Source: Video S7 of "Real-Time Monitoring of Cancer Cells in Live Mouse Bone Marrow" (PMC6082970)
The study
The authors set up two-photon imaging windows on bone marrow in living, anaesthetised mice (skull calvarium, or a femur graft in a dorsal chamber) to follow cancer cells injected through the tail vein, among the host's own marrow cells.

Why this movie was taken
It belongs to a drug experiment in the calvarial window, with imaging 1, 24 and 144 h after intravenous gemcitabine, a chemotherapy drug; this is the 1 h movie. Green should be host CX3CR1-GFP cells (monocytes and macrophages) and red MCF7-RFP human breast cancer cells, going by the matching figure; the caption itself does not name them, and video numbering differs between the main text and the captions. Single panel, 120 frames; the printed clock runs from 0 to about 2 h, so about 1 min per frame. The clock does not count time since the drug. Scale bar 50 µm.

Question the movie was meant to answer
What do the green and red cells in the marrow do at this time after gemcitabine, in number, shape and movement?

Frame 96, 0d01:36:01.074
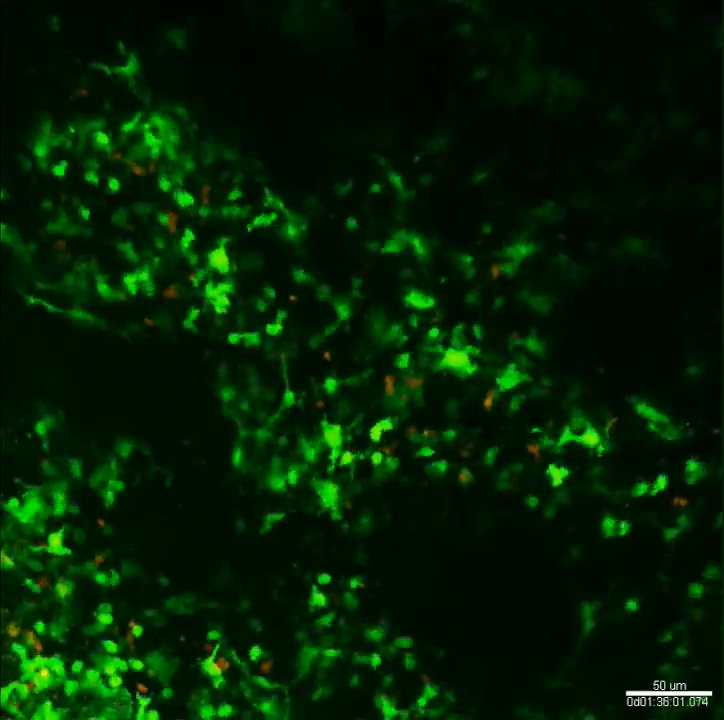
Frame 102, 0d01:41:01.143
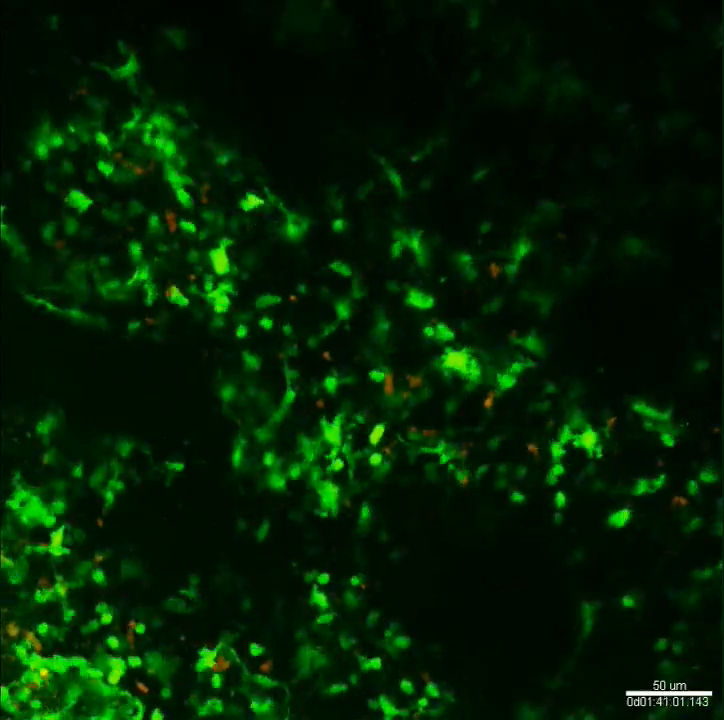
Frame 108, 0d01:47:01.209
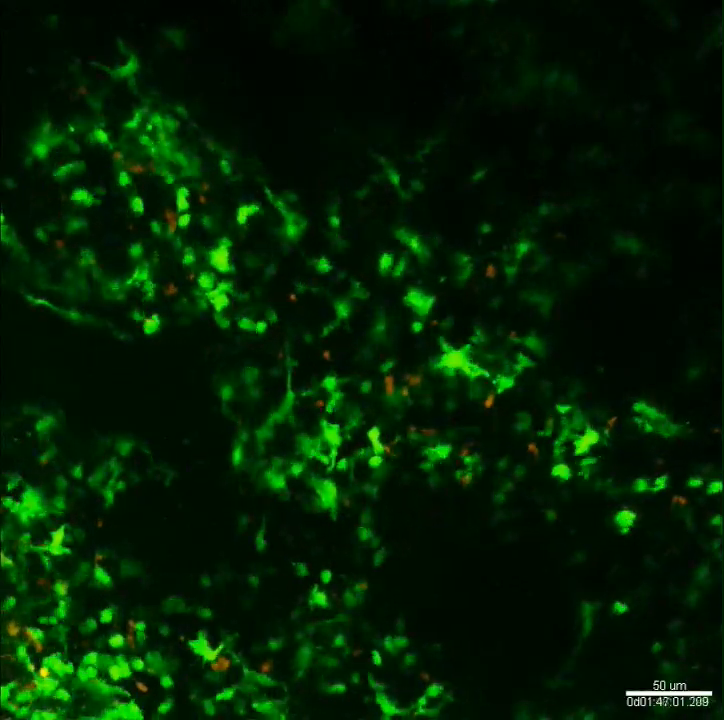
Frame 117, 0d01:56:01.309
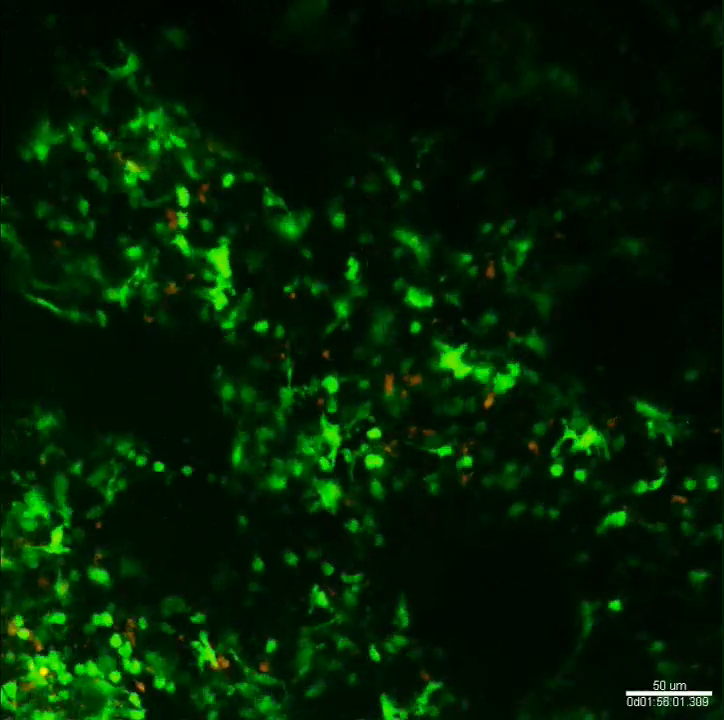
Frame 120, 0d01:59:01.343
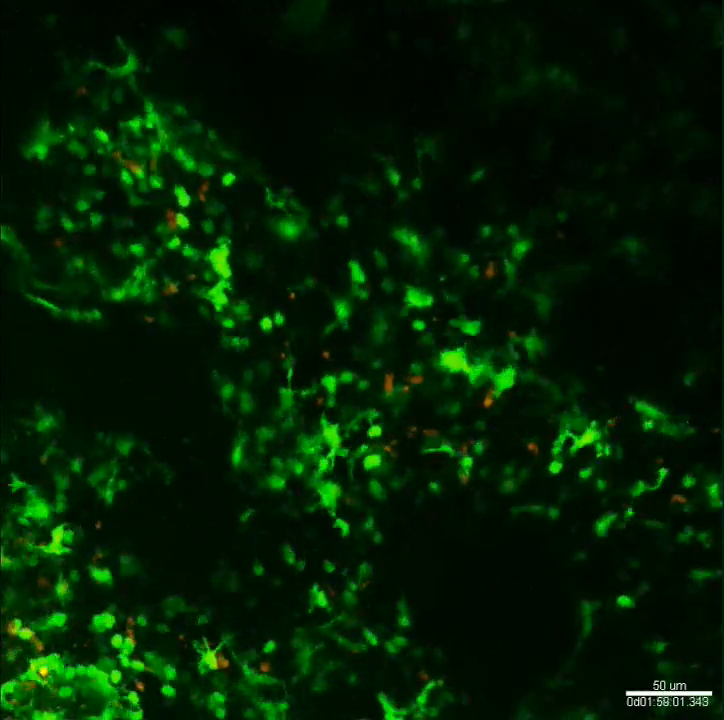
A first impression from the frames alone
A row of GFP spots may be one cell sampled several times on a path used earlier by a slower cell. Seen: at clock 116 min, three or more round GFP spots of similar size lie in a line, about 13-17 µm apart by my estimate from the sheets. They are absent a minute before and after. The line matches the 39 µm path a single GFP cell took at 100-103 min, when it looked stretched and, in frame 103, faintly striped. Inference: if each frame is built from several sequential slices or averaged passes, a flowing cell would leave separate spots and a slower one an overlapping, comb-like streak. One acquisition effect would explain both shapes, and the spot spacing would measure speed. The path would then be a narrow vessel joining two marrow pockets across bone or unlabelled tissue, used at two very different speeds. The rival reading, several similar cells passing in file within one minute, would be a burst of monocyte traffic. The notes left this open.

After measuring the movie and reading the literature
One drifting marrow cell probably photographed several times over
A row of seven green dots, seen once in two hours in living mouse bone marrow, is probably one fast-moving immune cell caught again and again while the microscope stepped through depth, close to the route another cell had crawled along about 15 minutes earlier.

The raw slices, slice times and a vessel dye are missing, so the cause below is inferred, from one event.

Between two marrow pockets in the skull window lies a dark gap. In frames 101-104 one GFP cell crosses it at 12-14 µm/min, then merges with other signal. It is about 8.7 by 4.5 µm. Patrolling monocytes crawl at similar speeds in other organs, so crawling is an ordinary reading, though no marker proves it.

In frame 117 seven spots lie across the gap and are absent in the frames before and after. Three of the bright ones, sized, are round and 5-6 µm wide. Gaps widen from 6 to 17 µm and narrow to 7 µm. The observation is confirmed, with more spots and less even spacing than first reported. Such a row occurs in 1 of 118 frames and 0 of 4 other movies, though dim rows could be missed. The gap is not otherwise empty: a faint thin line lies near the slow path, and its tip glints in frames 58 and 71.

The best reading, about 80%, is one cell sampled repeatedly. The Methods report 1 µm steps over 30-50 µm every 30-60 s. A 6 µm cell moving more than its own width per slice would, in a projection, leave a row of round spots: 8 to 14 in simulation, depending on axial blur. Seven is at or below the low end. Seven separate cells would have to arrive, hold still and leave between neighbouring frames, unless the movie is a single plane. The paper does not state how frames were rendered. The implied 3-28 µm/s is therefore a rough inference.

Two results count against a simple version. The row dims abruptly on the right, while the simulated profile is even. The slow cell dims there too, so the tissue may be the cause, but brightness cannot confirm slice order.

The wider claim, that one effect explains both events, is not supported. Across nine settings the slow cell is stretched by only 0.1-1.6 µm and never as long or narrow as seen. Bands in frame 103 are near compression-block size.

The two routes lie 1.5-6 µm apart. A shared small vessel is plausible but untested.

The source paper shows crawling at vessel walls but not the row or a fast passage. The nearest paper opened, on calvarial marrow, already describes cells flowing or migrating in vessels. What remains is a caution: counting the spots as cells would probably turn one passage into a burst of seven.

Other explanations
(1) Several similar cells in file within one minute, about 16%. For: the uneven brightness and the abrupt dimming; a single-plane recording would show exactly this. Against: in a stack each moving cell would leave its own train, so seven single spots need seven cells that arrive after frame 116, hold still, and leave before 118; no comparable row in 117 other frames. (2) Movie or codec artefact, about 3%. Against: drift about 0.1 px and codec jumps elsewhere. (3) Beads or fragments, about 1%. Against: nothing left at the sites in 116 or 118. (4) Stepwise movement within the stack explains the slow cell's stretch or banding, about 25%; not excluded. (5) Path: bone surface or unlabelled tissue instead of a vessel, or two parallel routes 1.5-6 µm apart. The faint thin line in the corridor may be a cell process or a lining cell; its identity is unknown.

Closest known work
Nearest opened: PMC5343427 (passages): calvarial two-photon imaging, slowly flowing or migrating cells in large marrow vessels and cells migrating along the wall; different reporter, no multi-spot trail in the passages read. PMC8485030 (passages): patrolling monocytes crawl about 9-10 µm/min in healthy kidney and lung and are 100-1,000 times slower than rolling leukocytes; the slow cell at 12-14 µm/min is similar, organ differs. PMC6082970 (opened, source): CX3CR1-GFP patrolling cells crawling around marrow vessel walls; no fast passage. PMC5332504 (passages): crawling CX3CR1-GFP monocytes in spinal cord vessels. PMC6049032 and PMC7187339 (passages): intravital tracking and motion artefacts; repeated sampling of one cell not found in what I read. PMC9022085 (abstract only): line scans for blood speed, a deliberate use of scan motion. LEFT AS NEW: only this worked example of a probable repeat-sampled cell; that a moving object repeats across slices is general microscope knowledge, for which I found no named paper.

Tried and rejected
A loose search gave 4-spot chains in many frames, from crowded signal, so it could not discriminate; replaced by a stricter one. Brightness order as proof of slice order: rejected, as the slow cell dims at the same place and the simulated profile is even. Motion blur for the slow shape: simulated over nine settings, falls short. Following the slow cell to frame 107: withdrawn, identity lost after 104. 'Corridor otherwise empty': withdrawn; a faint line and two glints are there. Other colour channels are too weak for timing. Synthetic rows tested only the spot threshold. One script returned no output and was rerun.

